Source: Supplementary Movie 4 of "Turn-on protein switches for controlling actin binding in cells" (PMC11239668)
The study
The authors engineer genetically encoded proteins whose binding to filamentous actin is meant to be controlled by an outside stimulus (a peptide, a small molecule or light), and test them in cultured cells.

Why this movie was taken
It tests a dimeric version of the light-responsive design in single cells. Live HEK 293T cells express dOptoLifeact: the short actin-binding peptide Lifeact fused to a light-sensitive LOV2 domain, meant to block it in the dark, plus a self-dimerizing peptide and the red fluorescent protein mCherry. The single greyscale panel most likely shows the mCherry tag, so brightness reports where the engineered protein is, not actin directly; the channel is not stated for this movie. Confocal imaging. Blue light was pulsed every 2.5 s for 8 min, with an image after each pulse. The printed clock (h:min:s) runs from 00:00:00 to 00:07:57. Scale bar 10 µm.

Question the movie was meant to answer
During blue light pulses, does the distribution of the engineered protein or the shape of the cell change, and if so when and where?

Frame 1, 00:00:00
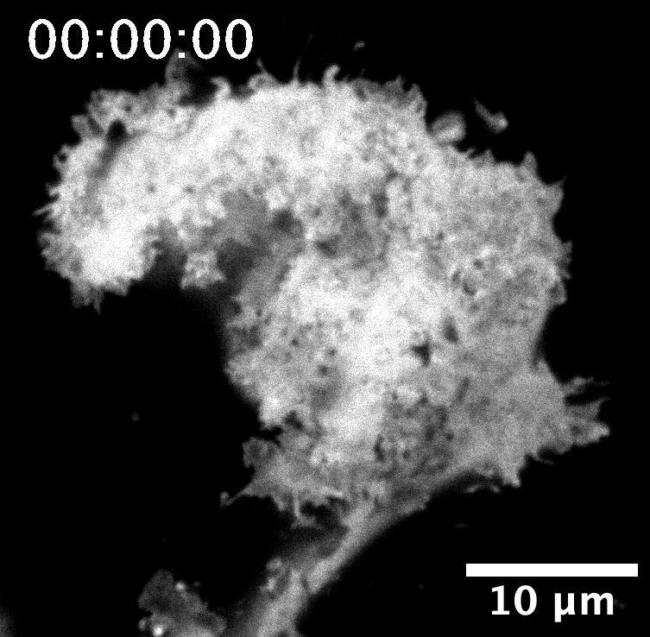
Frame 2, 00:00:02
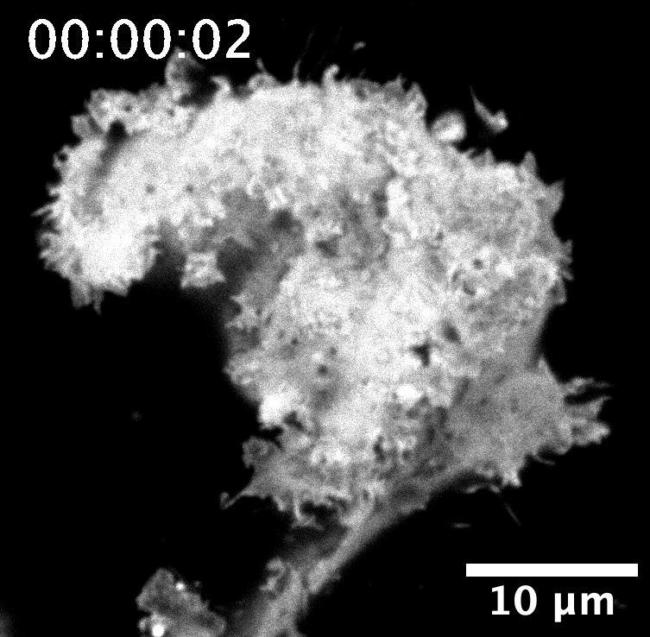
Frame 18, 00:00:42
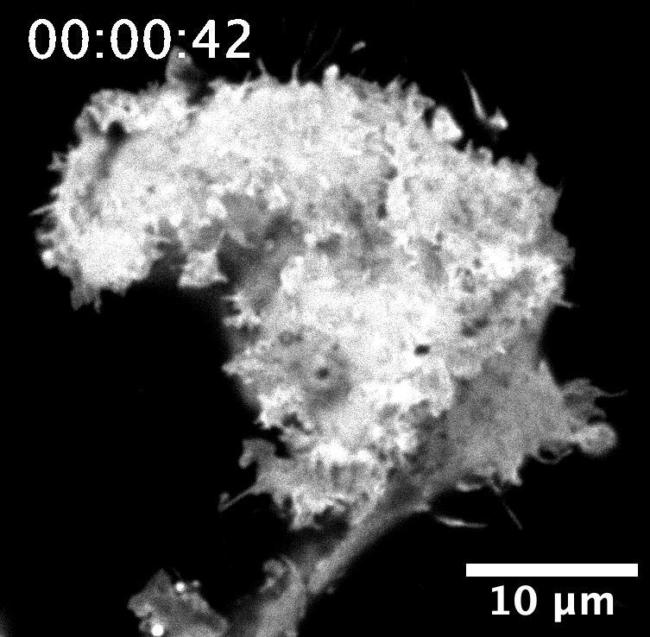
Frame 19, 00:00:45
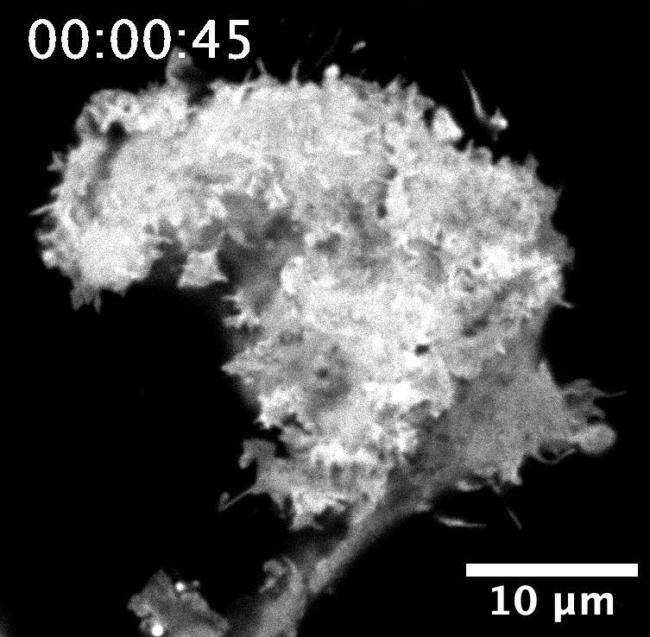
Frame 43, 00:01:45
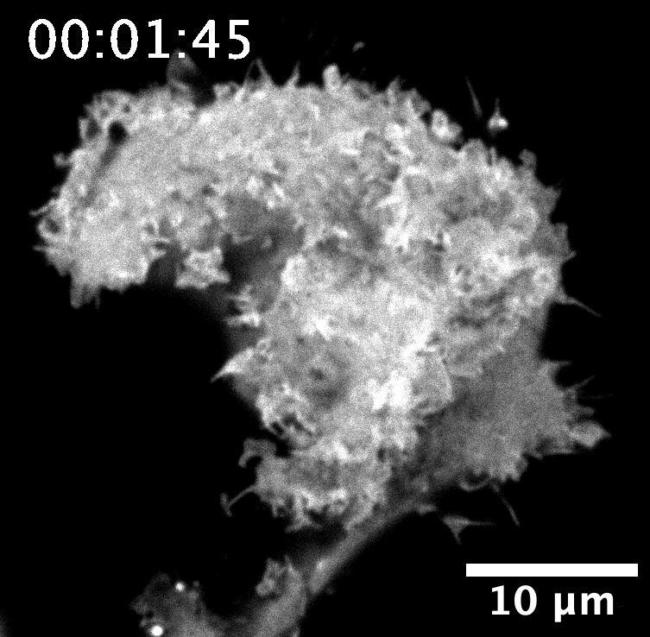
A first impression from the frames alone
The cortex quietens across the whole cell during the pulse series without contracting. Seen: in the first minute, folds, right-hand ruffles and spikes rearrange between sheets. In the last two minutes the same ridge, triangular fold, strand and spikes are nearly superimposable. My earlier notes estimated about a tenfold fall in pattern change over 45 s. Established: Lifeact-type binders can slow filament turnover at high occupancy, and a dimer could bridge filaments. Inference: light-gated dimers may jam cortical turnover while leaving cell shape and net tension roughly unchanged, making the tool an actin 'brake' rather than a contraction trigger. Light stress or settling after the start of imaging could do the same, and lower signal reduces measured change.

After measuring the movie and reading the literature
Cell surface slows while an actin clamp is lit
In one human cell making a light-switched actin-bridging protein, the restless folds and spikes slowed about five-fold over eight minutes of light pulses while the cell shrank slightly, but no control film shows whether the protein or the light itself was the cause.

What cannot be settled comes first. This is one cell in one film, with no non-binding control, no dark recovery and no measure of actin turnover. The only dose test possible inside the cell did not help the protein explanation: slowing by mid-movie is unrelated to how bright the probe is.

The slowing itself is there. At the start the fine pattern of folds and spikes loses about a third of its identity every 45 seconds; in the last minute it loses about 2%. Tracking small patches, which follows position rather than brightness, gives about 86 nm per 45 seconds early and 16 nm late, and 395 of 402 patches slowed. Signal falls by about 70%, but dimming the early frames and adding noise leaves their motion intact. Measured as intensity-normalised change the fall is only about threefold, because contrast rises.

The cell does contract a little. Tracked patches draw together by about 2% in length, and an imposed 1% shrink was recovered. Outline area falls 12-17%, inflated by probe leaving thin regions. The authors measured about 20% on average in a GFP channel. 'Brake, not contraction trigger' therefore fails.

One bleb swells from about 4:40 to 5:40 and then stays for over two minutes without a visible labelled rim. Blebs usually retract in one to two minutes. A cortex that has stopped rebuilding would do this, and so would a light-damaged cell.

For the protein, the midpoint of slowing, about four minutes, is close to the published binding half-time of monomer Lifeact optoCAST, 3.93 minutes, and the dOptoABS tissue film keeps moving under similar pulses. Cell type and binder differ there, so this is mild evidence. For the light, every pulse carried strong 405 and 488 nm light, slowing is nearly uniform and begins at once, and a dimmer region slows as fully. The monomer film is near its floor and decides nothing.

High Lifeact is already known to reduce actin change. What remains new is a fall within one cell in minutes, which I did not find in the source or elsewhere. I put locking by bound dimer and photodamage at about 40% each. Identical pulses on HEK cells with mCherry alone, a Lifeact-dead dimer and the monomer, then darkness, would decide.

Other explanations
1. Photodamage or energy loss from the light (~40%, practically level with the best). For: 405 and 488 nm at 55% and 90% laser power with 561 nm every 2.5 s; signal falls ~70%; slowing near-uniform and independent of probe brightness; unretracted bleb; blue light produces H2O2 and alters motility in other cells. Against: MDCK island keeps moving; GFP-only cells barely change area (Fig. 6b), though their surface motion is not reported. Not testable here.

2. Ruffling evoked at the start that relaxes, or settling (~12%). For: no pre-light frames; slowing starts at once. Against: motion falls close to the floor, further than I would expect of settling (inference).

3. Readout change only: early texture is cytosolic thickness, late texture is stable bound actin (~6%). For: normalised change falls only ~2.7-2.9x. Against: patch displacement falls ~5x.

4. Falling signal, codec freezing or defocus (~2%). Dimming test negative, codec freezing small; contrast rises, against defocus.

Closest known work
Nearest: PMC6397297 (opened in passages). Lifeact-TagGFP2 in mesenchymal stem cells reduces frame-to-frame F-actin change and migration with dose; reduced cofilin binding is proposed. Same: more Lifeact, less actin reorganisation. Differs: compared across cells of different expression, not dimeric. Left as new: an approximately five-fold fall within one cell in minutes; its cause is untested.
PMC11239668 (source, opened in passages): same movie; crosslinking and contraction, not slowing.
PMC8718804 (opened in passages): blue light makes H2O2 and changes PC3 motility; 2 min at moderate intensity had no later effect. No cortical freeze in the passages read.
PMC4632591 (opened in passages): bleb retraction takes 1-2 min; the bleb here stays longer.
PMC7717565 (abstract only): Lifeact holds actin's D-loop closed.
PMC11809415 (abstract only): F-tractin bundles actin and impairs migration at high expression.
No light-gated version was found in the searches.

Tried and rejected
Falling signal: rejected by degrading early frames. Codec-frozen noise: small. Global drift: removed. Raw frame differences: set aside, dominated by noise and brightness, 6.5 -> 3.6. Movie 3 as monomer control: rejected, near the floor. Silhouette area as clean contraction: rejected, threshold-dependent. Within-cell dose dependence on probe brightness: tested, not found. Early lower-right swelling as a retracting-bleb comparison: identity uncertain, not used. A check failed on a library argument and was rerun as a check. Scale bars in Movies 3 and 5 were not read reliably, so their motion is given only in pixels.

